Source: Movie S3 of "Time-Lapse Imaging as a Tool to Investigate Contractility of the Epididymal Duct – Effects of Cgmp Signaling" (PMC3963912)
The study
The authors isolate short pieces of epididymal duct from adult Wistar rats, keep them at 34°C in a microscopy well, film them and test how drugs acting on cGMP signalling affect the behaviour of the duct wall.

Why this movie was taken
It is a drug test on one duct segment from the caput region. Transmitted light, greyscale, no fluorescent marker, single view. Printed labels list the additions cumulatively: "spontaneous" (no drug yet), then sildenafil (5 µM, inhibits the cGMP-degrading enzyme PDE5), SNP (100 µM, a nitric oxide donor that stimulates soluble guanylyl cyclase) and noradrenaline (dose not given; added last, mainly to check tissue viability). The printed clock (m:s) runs from 00:00 to 16:36 over 250 frames, so about 4 s per frame on average; the paper gives 1 frame/s for capture. No scale bar in the frames; objective 10× or 20×. Whether this segment was pinned or collagen-embedded is not stated.

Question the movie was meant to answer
Does movement of the duct wall or of the luminal contents change after each addition, and if so how?

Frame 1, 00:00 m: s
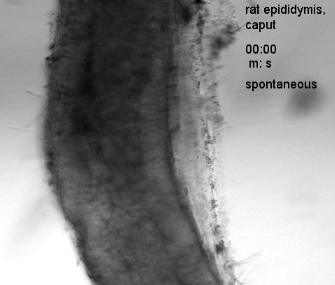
The caput epididymal duct is a muscular tube that carries sperm not yet able to swim for themselves. Its tall epithelium probably accounts for the paler, cross-striated band inside each edge, with the cells standing perpendicular to the wall. The dense, patchy core is probably the lumen, where packed sperm and fluid absorb and scatter light. A thin smooth muscle coat wraps the epithelium and should lie within the dark outline, although single muscle cells cannot be resolved. The pale, fibrous strip along one flank looks like leftover connective tissue.

In other work, this muscle contracts spontaneously as calcium enters its cells, shuttling the contents to and fro with a slow net advance. Nitric oxide stimulates guanylyl cyclase to make cGMP, which relaxes smooth muscle through protein kinase G, while PDE5 breaks cGMP down. Sildenafil therefore tests whether cGMP the duct already makes restrains contraction, and SNP adds a push on synthesis. Noradrenaline, normally a contractile stimulus here, asks whether the muscle can still respond.

The duct is now undrugged, its outline continuous and gently curved, with no sharp local constriction. One frame cannot show whether the muscle is resting or between contractions, so this serves as the reference shape.

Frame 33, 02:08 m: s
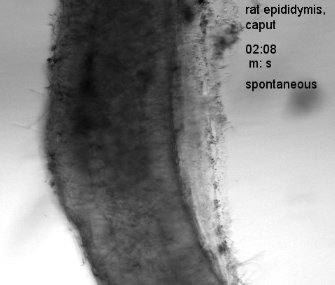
The undrugged duct is contracting spontaneously, and 02:08 catches one of a series of brief squeezes. Since the start its walls have twitched roughly every 12 to 24 s (clearly at 00:52, 01:16, 01:36 and 01:52), each lasting one or two frames, under about 8 s, before the reference shape returns. The squeezes are local: at 00:52 the middle narrows by about 2.5% while the lower stretch widens by nearly 3%.

By 02:08 the pattern is reversed. The middle is about 3% wider, with the wall beside the connective tissue pushed outward and carrying that tissue along, while the lowest free wall has drawn inward and its small bulge has flattened. Circular muscle shortening at one level probably pushes fluid and sperm into the relaxed stretch beside it, as expected when local contraction raises pressure (PMC11278975). Constriction at different levels fits travelling contractions, but one frame every 4 s cannot show their direction.

The mesh-like luminal contents rearrange with each twitch and hold still in the short rests between, so the wall's own contractions probably stir them.

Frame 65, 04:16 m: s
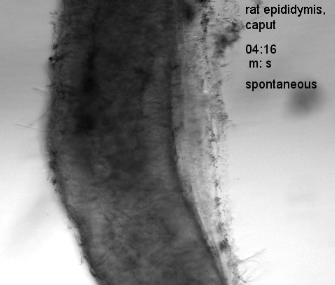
The undrugged duct keeps up its spontaneous rhythm. The 02:08 distension is gone by 02:12, and at 02:24 the muscle squeezes again: the middle narrows by about 3.5% while the lower stretch widens by about 1%, and the resting shape is back by 02:28. Further twitches follow through 02:44, 03:04, 03:28 and 04:04, about one every 16 s. Recovery within one or two frames fits circular muscle relaxing quickly while fluid flows back and the wall recoils.

Some twitches, such as 02:44, mainly shift the whole segment sideways by a few percent of its width and bring it back, probably because muscle contracting out of view tugs or bends it.

Just before this frame, at 04:12, the upper stretch is squeezed by about 2.5% and the lower stretch is nearly 2% wider. At 04:16 the whole segment sits toward the connective tissue side with its width almost kept, probably the tail of the same contraction.

The luminal mesh is redrawn with nearly every twitch. A branched dark structure near the lower epithelial border often reappears, so it may be a fold of the lining rather than contents.

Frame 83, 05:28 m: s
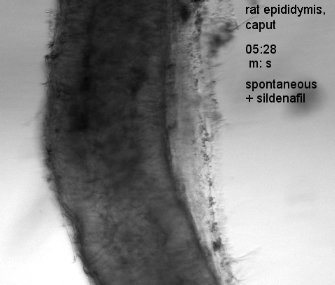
The duct goes on contracting up to and just after the sildenafil label, then stops. Squeezes come at 04:24, 04:40 and 04:52. At 04:40 the upper and middle stretches narrow by about 3% while the lower stretch widens by about as much, and the shape is back within one frame. This is the clearest sign that the circular muscle displaces contents into the next stretch.

Sildenafil appears on the label at 05:00. The muscle still squeezes the upper stretch at 05:12, and the segment is shifted at 05:16; after 05:20 it comes to rest. By 05:28 both walls and the connective tissue have settled toward the free side and the duct is about 1.5% narrower than its undrugged resting width. Perhaps fluid is no longer being pushed in once the contractions stop.

Cessation within about 20 s of the label would fit blocked PDE5 letting cGMP build up quickly in the muscle, but the rest has lasted only about 12 s, no longer than ordinary gaps, so it is too early to credit the drug.

The luminal mesh is redrawn with each squeeze, then nearly stops changing after 05:20.

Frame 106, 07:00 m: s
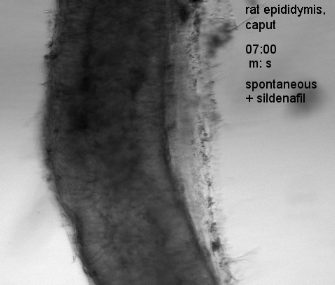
Under sildenafil the duct muscle is silent. From 05:28 to 07:00 no local squeeze or distension appears. At 05:40 the whole segment shifts slightly toward the connective tissue and returns within one frame, with its width kept and its contents undisturbed; this could be a last weak contraction out of view or a nudge.

The pause since 05:16 is now about 1 min 44 s, whereas the undrugged duct twitched roughly every 15 s, so some six or seven contractions are missing. This fits cGMP accumulating once PDE5 is blocked and suppressing the calcium events that start each contraction. In organ bath work, sildenafil lowers the frequency of spontaneous epididymal contractions, and PDE5 lies in the duct's smooth muscle rather than its epithelium (PMC3363242).

The duct does not dilate. Its width creeps down by about 1%, mostly through the side bearing connective tissue, too slowly to be a squeeze. Resting muscle may have had little tone to lose, while the filling driven by contraction has ended.

The luminal mesh is almost frozen, so its earlier stirring probably came from wall contractions. The lamp dims, so the darker core is not evidence of filling.

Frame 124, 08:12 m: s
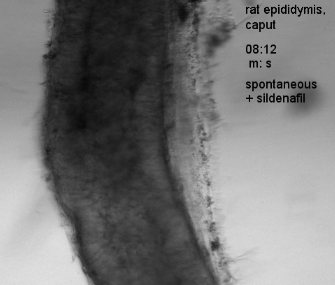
The duct muscle remains silent under sildenafil. From 07:00 to 08:12 both walls keep their curve and width, with no squeeze or distension. At 08:00 the whole segment shifts by about 1% of its width and returns, without deforming or stirring its contents, so this is not a clear contraction.

The pause since 05:16 is now nearly three minutes, against about 15 s between undrugged twitches, so roughly a dozen contractions have been skipped. Chance irregularity is a poor explanation. Cyclic GMP building up behind blocked PDE5 fits well, but this segment has no vehicle control, so rundown or an effect of the addition itself cannot be excluded.

The width stays about 2 to 3% below its undrugged resting value, with almost no further narrowing. Any drug effect is therefore on the contractions rather than a visible loss of resting tone.

Dark patches in the upper core and the finer mesh lower down all hold their places. With the wall still, there is no sign of mixing or transport.

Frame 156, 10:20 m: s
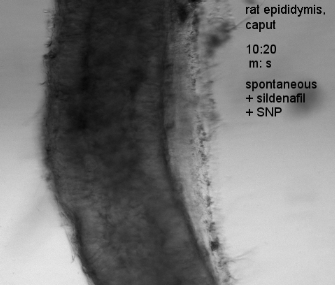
The duct wall stays quiet as SNP joins sildenafil. SNP is on the label from 08:20, and neither its arrival nor the two minutes that follow bring a squeeze or distension; walls, free-side bulge and connective tissue keep their positions through 10:20. The pause since 05:16 is now about five minutes, in which the undrugged rhythm would have given some twenty contractions. Nitric oxide from SNP should drive cGMP synthesis while PDE5 is blocked, probably keeping muscle calcium, or sensitivity to calcium, too low for contraction. But the duct was already still, so SNP's own contribution cannot be separated, and a segment that had run down would look the same.

The width does not increase even with added nitric oxide; it stays about 2 to 3% below its undrugged resting value. Resting muscle with little tone to lose fits this better than a shortage of cGMP.

The dark patches in the upper core and the lower mesh are essentially unchanged over the whole interval, so there is no sign of mixing or bulk transport.

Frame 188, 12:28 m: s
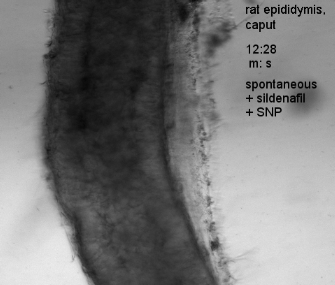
The duct wall remains at rest for most of this interval under sildenafil and SNP, then gives a first faint stir. At 12:08, about seven minutes after the last clear contraction, the lower wall shifts by about 1% of the duct's width and the mesh in the lower lumen is redrawn; the wall is back by 12:12 with the contents largely resettled. No squeeze like the undrugged ones is visible. Because contents and wall move together, this may be a feeble contraction or a pressure pulse from muscle out of view, but a small disturbance of the well could do the same.

Until then the lumen contents were fixed in place for minutes, which argues against twitching sperm or settling as the cause of mixing in this segment.

The long halt fits cGMP staying high while synthesis is driven and PDE5 is blocked. If the stir is muscular, the pacemaking activity is suppressed rather than lost, but a run-down segment could also twitch feebly. A contractile response to noradrenaline would show whether the muscle still works.

The width still shows no dilation.

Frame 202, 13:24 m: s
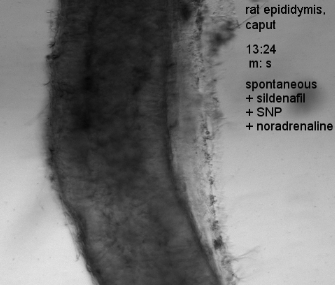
The duct muscle is no longer completely silent before noradrenaline arrives. Small whole-segment shifts of about 1% of the width come at 12:32 and 13:08, and at 12:52 a similar shift redraws the lower luminal mesh. They are much weaker than the undrugged squeezes and cause no clear constriction, so they are probably faint or distant contractions, though disturbance of the well is possible.

Noradrenaline is on the label from 13:20. In that first frame the contents of the upper lumen are displaced and the upper stretch is about 1.5% narrower; by 13:24 both have largely recovered, while the walls and connective tissue have shifted together toward the connective tissue side by about 2% of the width. The lower free wall has moved inward, but the opposite wall has moved outward as much, so that stretch keeps its width.

A brief upper squeeze may already be the muscle responding: in other smooth muscle, noradrenaline acts through alpha-1 receptors to release stored calcium, which can override cGMP's relaxing effect. The pipetting itself could also have nudged the segment. Repeated squeezes, or narrowing without further disturbance, would settle it.

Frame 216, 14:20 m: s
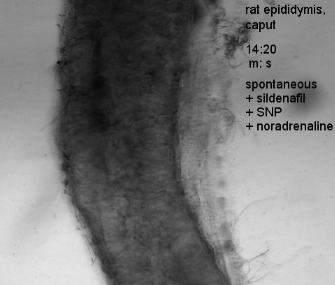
Noradrenaline has set the duct moving again. Within the first minute the walls jerk at 13:36, 14:00 and 14:12, with smaller shifts between, and the luminal contents are redrawn between every pair of frames, in sharp contrast to the preceding silence. The middle stretch is narrowed by about 2 to 5% and the lower stretch by about 2%, so a little sustained tone is developing alongside the twitches. The muscle is therefore alive and responsive, probably through alpha-1 driven calcium release outweighing the effect of cGMP.

Between 14:16 and 14:20 a much larger jerk carries the whole segment toward the connective tissue side, by about 5% of its width. The tissue clump moves further than the wall, and the strip's lower grains blur while the upper clump sharpens, which points to a roll or tilt. A contraction out of view, or of obliquely arranged muscle, could twist the duct; handling of the well is possible for this single jerk but does not explain the repeated ones.

The loops in the lower lumen at 14:20 may be folds or contents newly brought into focus.

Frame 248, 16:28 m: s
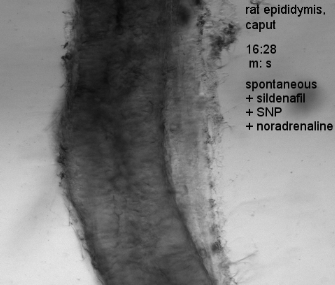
Noradrenaline now drives both fast twitching and growing tone. From 14:20 the segment swings toward the connective tissue and back over and over, at first in almost every other frame (14:20, 14:28, 14:36), later about every 8 to 12 s. One frame every 4 s may miss some, so the true rate could be higher. Each swing throws the connective tissue in and out of focus, so the duct rolls as it contracts.

Underneath, the muscle shortens steadily. The upper stretch is about 4% narrower by 14:40, 10% by 15:30 and roughly 14 to 20% by 16:28, depending on the level, while the lower stretch loses about 9%. The upper free wall moves inward and leaves a shoulder below it. The narrowing persists between swings, although rolling may exaggerate it.

Unlike the brief undrugged squeezes, this combines rhythm with sustained tone, probably from alpha-1 driven calcium release and calcium sensitization outweighing cGMP.

A transverse crease forms near the free wall, and the long-stationary dark patches break up as the contents are displaced again. The drug-treated muscle was clearly not exhausted, which favours restraint over irreversible rundown.

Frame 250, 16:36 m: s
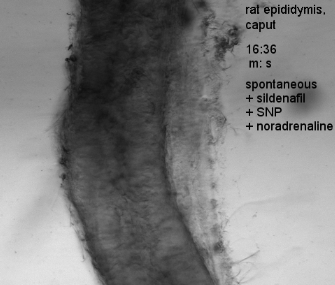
The noradrenaline-driven activity is still running as the movie ends. The segment goes on jerking: by 16:28 it has swung back toward the free side from its position at 16:24, and in the last four seconds the upper free wall steps inward again while the wall opposite moves little, sharpening the shoulder below it. The lower stretch keeps its width. Sustained tone is held throughout, so the circular muscle is probably both maintaining its calcium-driven tension and twitching on top of it.

The connective tissue drifts outward independently of the wall beside it, so some roll accompanies the narrowing and may exaggerate it. A dark streak in the upper lumen disappears during the same step, perhaps contents moving or a fold leaving focus.

Across this segment, regular contractions stopped soon after sildenafil and stayed away with SNP, apart from faint stirs in the last 70 s or so before noradrenaline, and without dilation. Noradrenaline then brought back movement at once and tone over minutes. This fits cGMP restraint of a living muscle, but an untreated time control is needed to exclude rundown.

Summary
The caput duct moves immature sperm by contracting the smooth muscle around its epithelium, which cGMP normally relaxes. Undrugged, this segment contracted spontaneously about every 15 s. Brief squeezes narrowed one level by about 2 to 4% while a neighbouring stretch often widened (00:52, 02:24, 04:40), and the luminal contents were stirred each time.

Sildenafil was on at 05:00. The last clear squeeze came at 05:12, and the duct was at rest by 05:28. It stayed silent, contents frozen, after SNP joined at 08:20. Faint stirs returned at 12:08, 12:32, 12:52 and 13:08. Resting width did not increase; it was 2 to 3% below the undrugged value.

Noradrenaline, on at 13:20, brought movement back within its first minute, then vigorous twitching about every 8 to 12 s from 14:20, with rolling. Tone rose steadily, narrowing the upper stretch by roughly 14 to 20% and the lower by about 9% by the end. The muscle was therefore alive, and probably noradrenaline's calcium signal and sensitization outweighed cGMP.

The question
Largely yes. Wall movement changed sharply after sildenafil, from a twitch every 15 s to almost seven minutes without a clear one. SNP added nothing visible, but the wall was already still, so its own effect cannot be judged; the faint stirs came late under both drugs. Noradrenaline restored rhythm and added sustained narrowing, though rolling may exaggerate it.

Luminal contents followed the wall: rearranged at each undrugged squeeze, fixed during the silence, and displaced continually under noradrenaline. Net transport cannot be measured.

In organ bath work, sildenafil and nitric oxide lower epididymal contraction frequency (PMC3363242), which supports cGMP restraint. In another caput segment filmed for the same paper, contractions continued under both drugs to about 18 min, so rundown is not inevitable and silencing is not universal. This segment has no untreated time control, and frames 4 s apart may miss some contractions.

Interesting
1. Contractions stopped without dilation, and the duct became slightly narrower. Perhaps cGMP suppresses the calcium events that trigger contraction, resting muscle has little tone to lose, and filling ends when contractions stop. Sure of the observation, unsure of the cause. Test: image muscle calcium and diameter together, with vehicle controls, a protein kinase G inhibitor and a calcium-free step to reveal resting tone.

2. Noradrenaline produced two responses: twitching almost at once, and tone that built over three minutes, more in the upper stretch than the lower. Fast pacemaking and slower calcium sensitization could explain the timing; receptor density or drug access could explain the unevenness. Fairly sure of both responses, less of the pattern because of the roll. Test: film faster and from two angles, add a Rho-kinase inhibitor, then stain for muscle actin and alpha-1 receptors.

3. Faint stirs reappeared under both drugs before noradrenaline. Fading drug action, pacemaker escape, distant contractions or disturbance of the well could explain them. Low confidence. Test: extend the drug period, renew the drugs midway and track beads in the well and the lumen.

